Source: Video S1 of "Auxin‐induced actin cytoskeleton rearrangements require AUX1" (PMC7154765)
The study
The authors use quantitative live imaging of cortical actin in root epidermal cells to relate actin filament organization and dynamics to cell length, and test how actin responds to short auxin treatments in wild-type and aux1 mutant roots.

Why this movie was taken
Most of the study uses single-plane images that do not follow growth, so one living Arabidopsis thaliana root was imaged by light sheet microscopy to measure the elongation of individual cells. No auxin treatment is mentioned. The seedling grew in a capillary tube in solidified medium. It expresses GFP-fABD2, which labels actin filaments (greyscale); the line is probably wild-type Col-0, but this is not stated for the movie. Each frame is a maximum projection, one every 15 min; the printed clock (h:min) runs from 00:00 to 09:45. Blue numbers mark 27 individually measured cells; short epidermal and cortical cells could not be told apart with certainty. The movie appears to have been registered. No scale is given.

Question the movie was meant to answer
How do individual cells in the elongation zone change in length over time, and does the appearance of their actin change as well?

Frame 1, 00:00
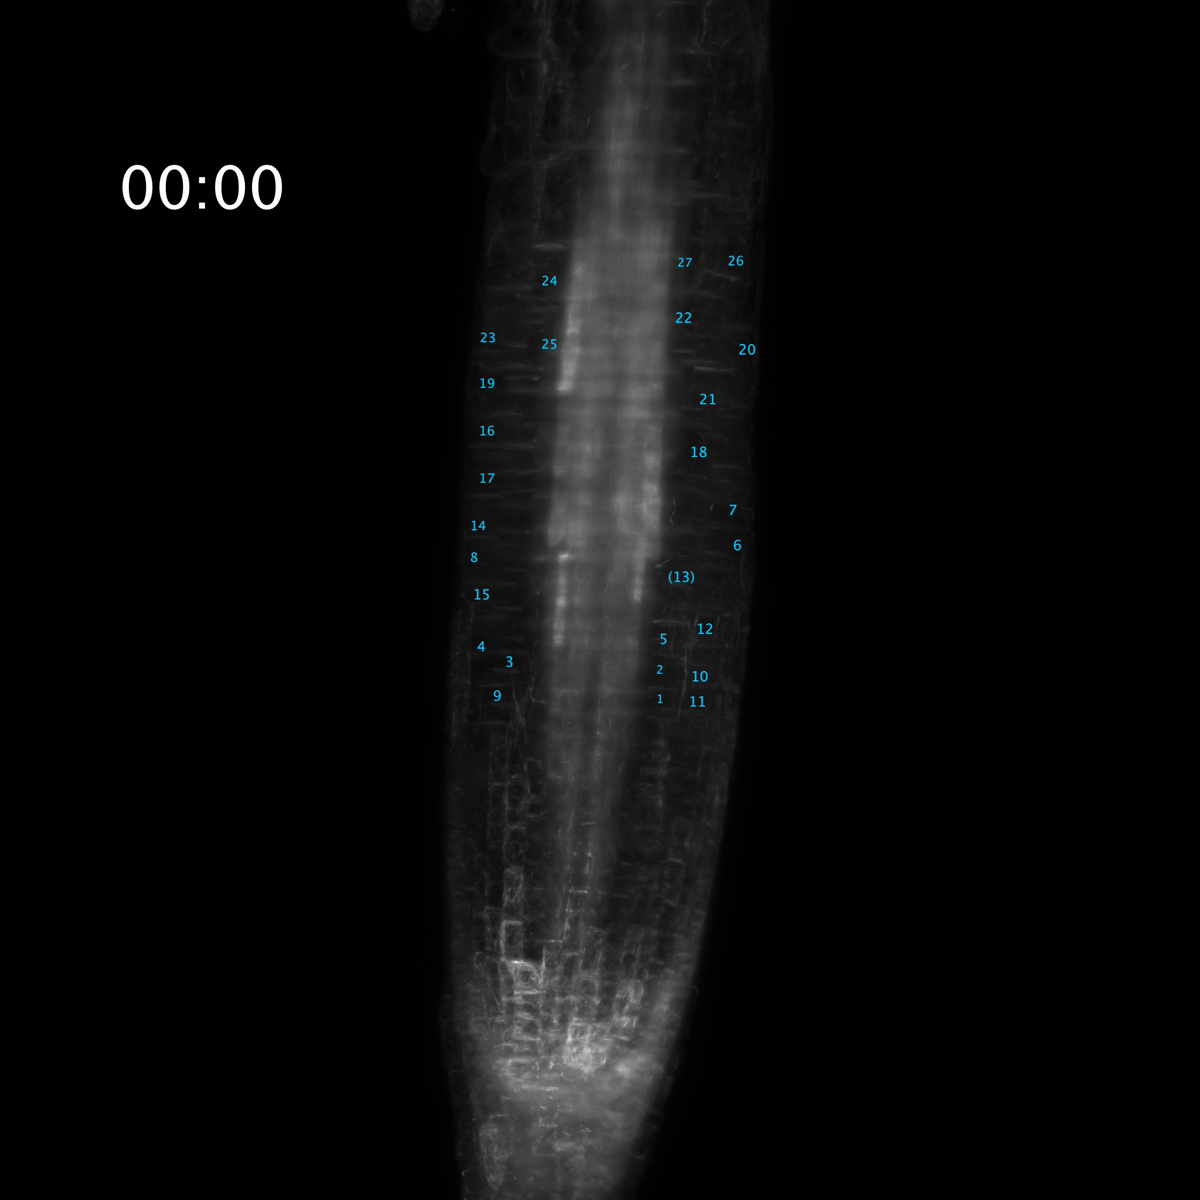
An Arabidopsis root grows by passing cells along a conveyor: the meristem behind the cap divides, and its daughters are displaced shootward relative to the tip as they enter the elongation zone. There, turgor stretches a loosened wall, mostly along the root axis because cellulose restrains widening. Cortical actin is thought to support this by guiding vesicles and organelles that supply membrane and wall material; auxin, taken up partly through AUX1, can alter both growth and actin. GFP-fABD2 binds along filaments, so it reports F-actin organization rather than growth itself. Following single cells tests whether actin changes as a given cell lengthens, which a snapshot can only infer from neighbours of different length.

At the start, the root already shows this gradient. Toward the tip, small boxy cells are outlined by bright actin, probably in the meristem and overlying cap. The 27 tracked cells lie shootward, and most are still short: closely spaced transverse actin bands, probably along end walls, divide their files, and the lowest cells (1, 2, 5, 9–11) sit nearest the meristem. Their actin is faint, with few resolved longitudinal strands. The strong, hazy stele signal comes from deep tissue summed in the projection, so it cannot be read as denser filaments. No rate can be judged yet.

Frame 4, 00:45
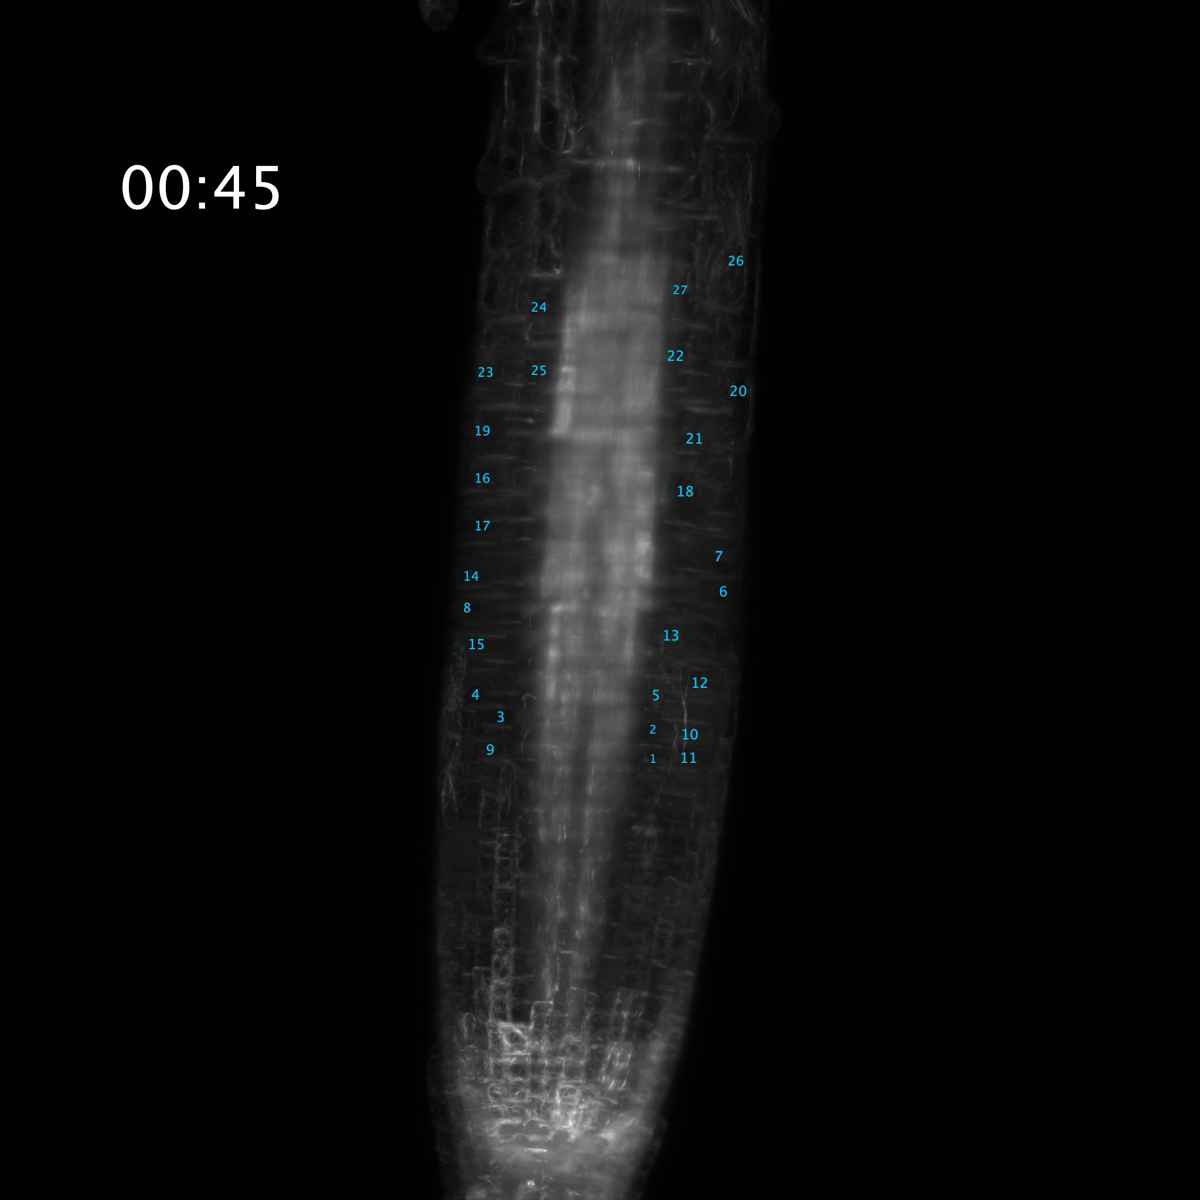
The elongation zone is now pushing the meristem and cap away from the older root, and the stretching is concentrated shootward. Cell 26's label stays put, but its tipward end wall advances about half as far as cells 1 and 2 and the bright meristematic cells beyond them, so cell 26 lies inside the stretching tissue. Measured between end walls, cells 22, 24, 25 and 27 each lengthen by roughly 7–11% in 45 min, while the tissue from cell 1 to the tip cells barely extends. This fits turgor-driven wall yielding behind a slowly growing meristem. The tip's advance per frame has already dropped by about a fifth.

Actin in the most shootward cells now resolves into longitudinal strands and curved loops, including inside cell 26, while shorter tracked cells keep mainly end-wall bands. Bundling as elongation proceeds is plausible, but a change in focus could also reveal these strands. Small bulges on the flanks of the oldest region are probably root hairs starting.

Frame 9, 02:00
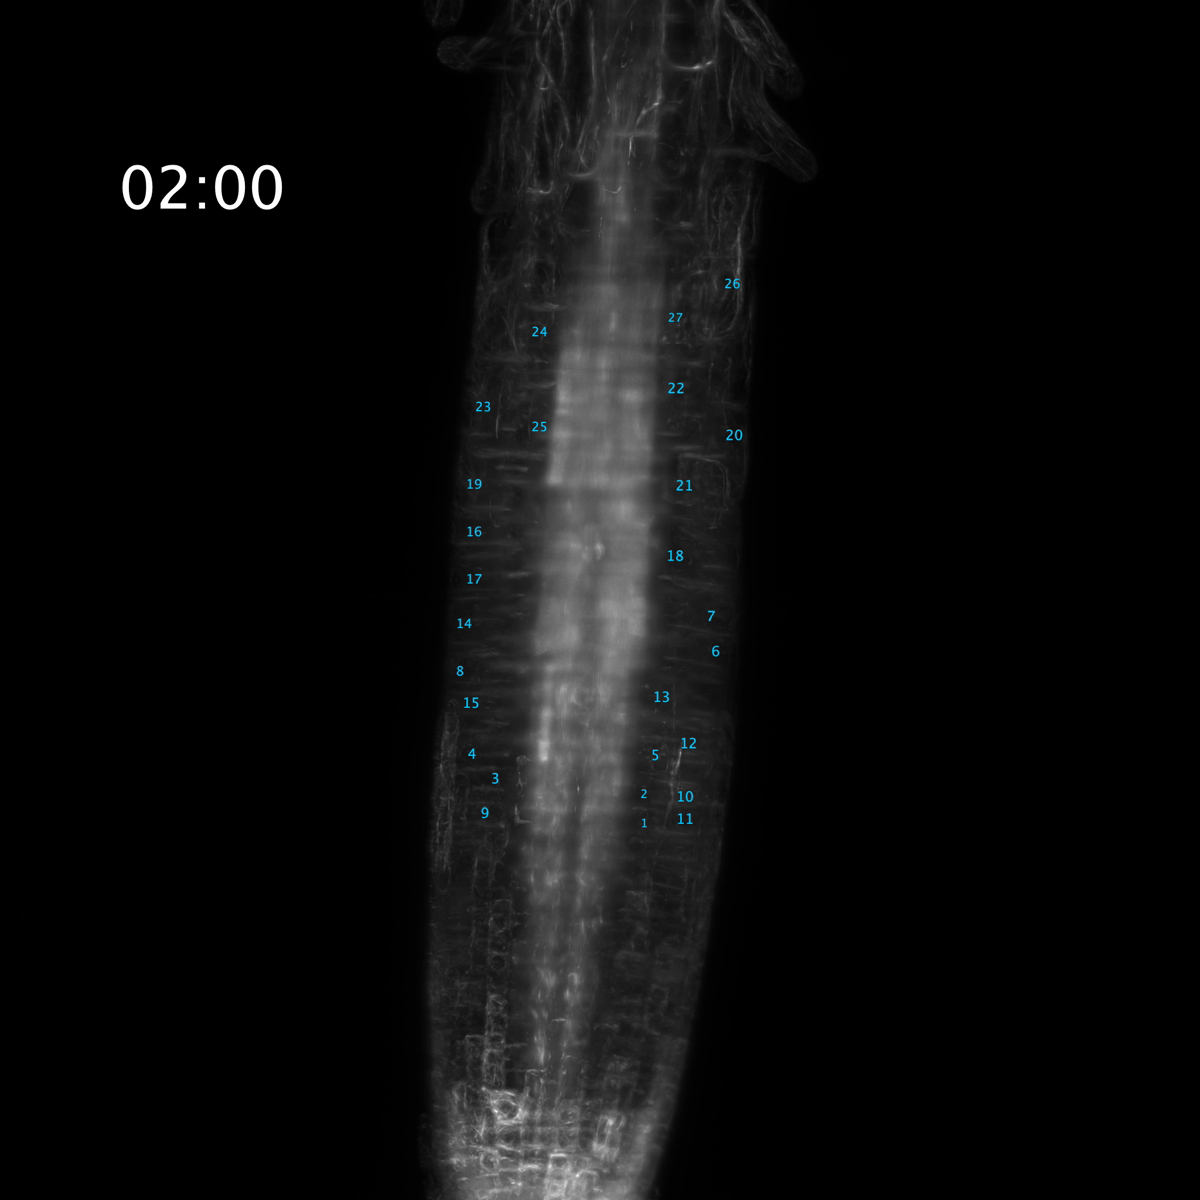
The root is still driving its tip forward, but the advance has slowed to little more than half of its starting rate, from about 0.3 to 0.16 root widths per hour. Handling, temperature or illumination could cause such a dip, and nothing here separates them. Nearly all the remaining stretch sits in the shootward cells: between end walls, cells 22, 24, 25 and 27 gain about 8–15% in 75 min, whereas cells 18 to 1 travel tipward with almost no change in spacing and are mostly carried. Wall yielding therefore rises steeply as cells reach the upper tracked zone.

Around cell 26, the earlier loops give way to long strands running with the root axis, and finer strands appear near cell 20. This fits actin bundling as cells lengthen, although changing depth could also expose these strands. Shorter cells keep mainly end-wall bands.

The flank bulges have become elongated root hairs containing lengthwise actin, confirming the earlier guess. In other work, such actin delivers vesicles toward the growing hair tip. Near the root tip, one cell that was bright from the start now shows a clear, rounded actin shell; it could be perinuclear actin or a stressed cell.

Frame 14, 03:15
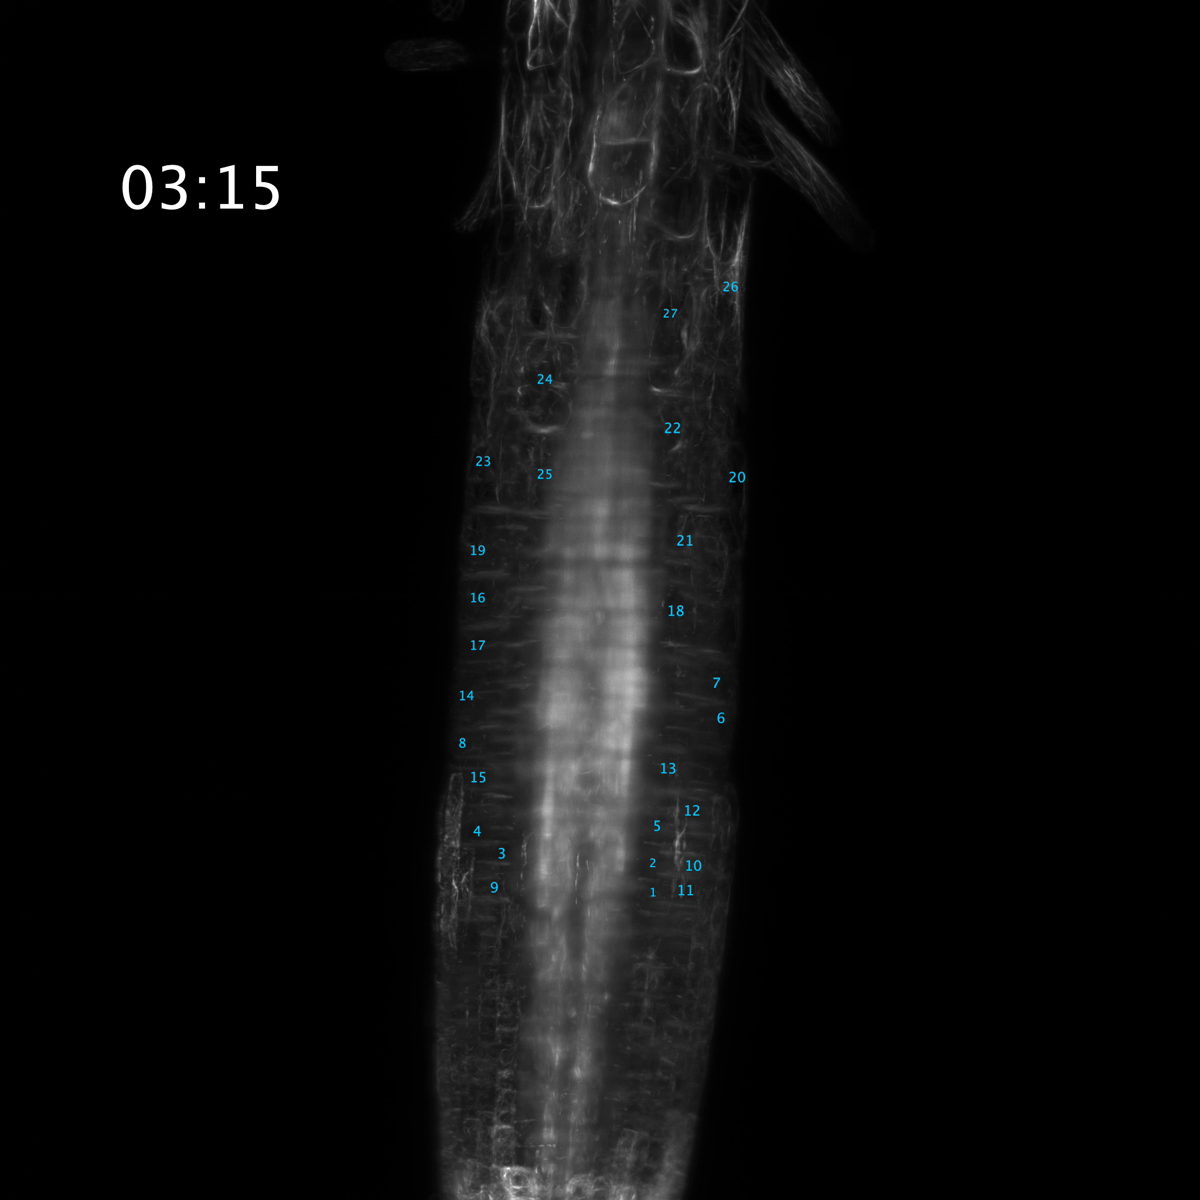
The root speeds up again, its tip advancing about 1.5 times as fast as at 02:00, and the shootward cells stretch faster. Between end walls, cells 24 and 25 gain about 20% and cell 22 nearly 30% in 75 min, against 8–14% in the previous 75 min, while the older cell 27 gains about 12% as before. The 18-to-1 span, nearly rigid until now, gains about 5%, mostly between 18 and 7, whereas cells 13 to 1 still ride together. Cells probably enter faster wall yielding as growth carries the meristem away from them.

Actin around cell 26 and its shootward neighbours forms more prominent longitudinal strands, and curved, partly ring-like arrays appear in cell 24, perhaps around a nucleus or vacuole. Cells that barely stretch keep closely spaced end-wall bands and few strands, supporting a link with elongation but not showing which comes first.

The flank hairs lengthen further. An outer layer with lengthwise actin, probably lateral root cap, ends beside cells 15 and 12 and travels with them, so the lowest tracked cells may still lie beneath it.

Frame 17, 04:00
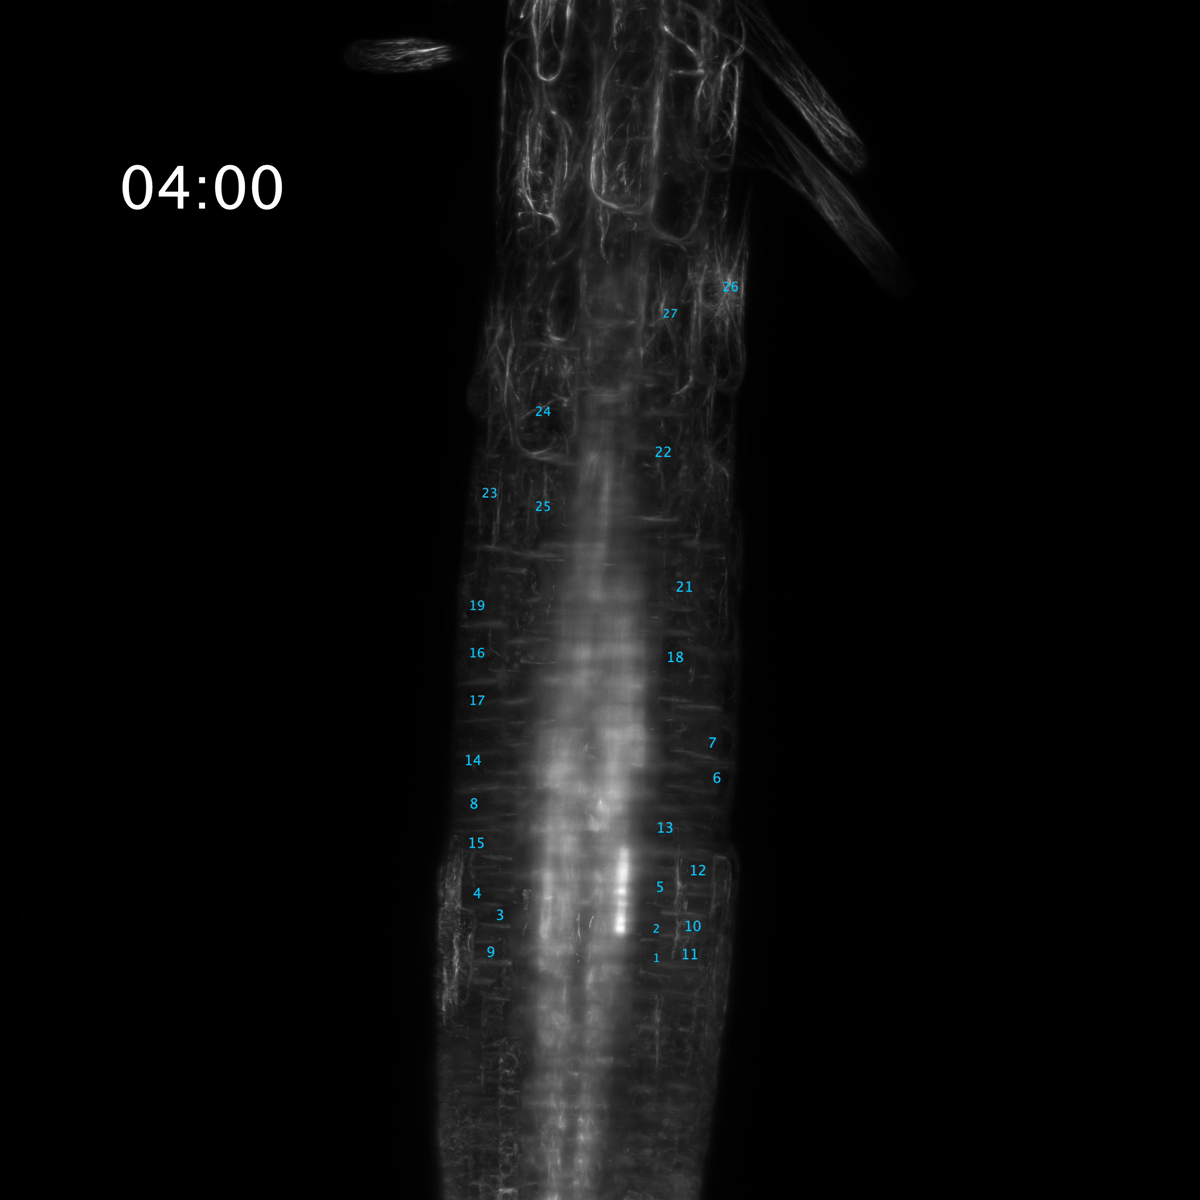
The root's advance has now passed its starting rate and is still rising, driven mainly by the shootward tracked cells. Between end walls, cells 22, 24 and 27 gain roughly 12–16% and cell 25 about 23% in only 45 min. On the opposite flank, cells 19 to 9 gain only a few percent and remain mostly carried. The 18-to-1 span gains about 7%, so yielding still seems to be spreading tipward, though near the limit of label precision. Cell 20 loses its label from 03:30, although its outline stays visible.

Cell 26 and its older neighbours carry denser longitudinal bundles and long loops, strengthening the link between actin organization and cell length. By 04:00 actin in the tipward half of cell 26 gathers into a bright star-like focus, and a low dome appears on the other flank beside cell 24, probably a new root hair.

Deep beside cells 2 and 5, one narrow stele cell or short file segment brightens from 03:30 to 04:00 and stays bright while travelling with its neighbours. A similar strip on the other side of the stele has been bright since about 01:45. Vascular cells, perhaps differentiating protophloem, may be reorganizing their actin; stress, altered reporter level or depth could look the same. Flank hairs continue to lengthen.

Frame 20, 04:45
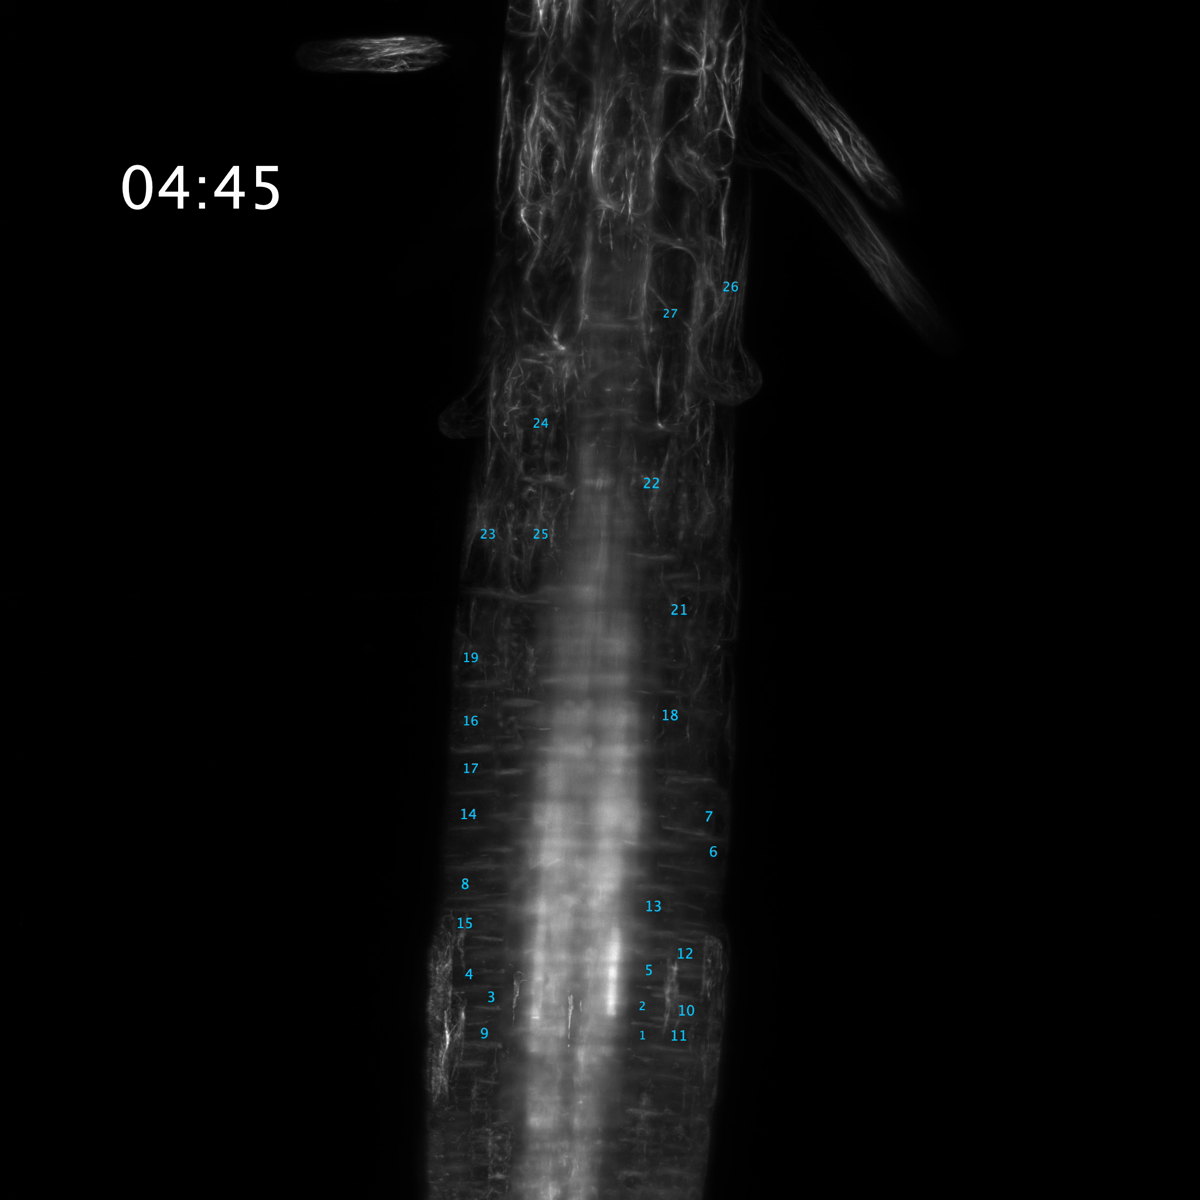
The root now grows at its fastest, about 0.4 root widths per hour, and the stretching tissue reaches further tipward on both flanks. Between end walls, cells 24, 25 and 22 gain about 15–26% in 45 min, while the older cell 27 gains only about 5% and is slowing. Cells 18 to 7 gain roughly 20%, and cells 19 to 8, previously almost rigid, about 15%. Below that, cells 13 to 1 and 15 to 9 are still simply carried, so wall yielding switches on over a short distance of tissue.

At the shootward end, new root hairs dome out on both flanks. The one at the tipward end of cell 26 holds its position while cell 22's tipward end wall moves away, suggesting that its parent cell has nearly stopped elongating; the dome appears in the same cell that held the star-like actin. By 04:30 a similar star forms in the next flank cell tipward, probably cell 20. The older hairs keep lengthening.

Longitudinal actin strands now appear around cells 22, 23 and 25 as this tissue stretches, so actin reorganization follows the same tipward progression. The bright stele segment keeps both its brightness and its length.

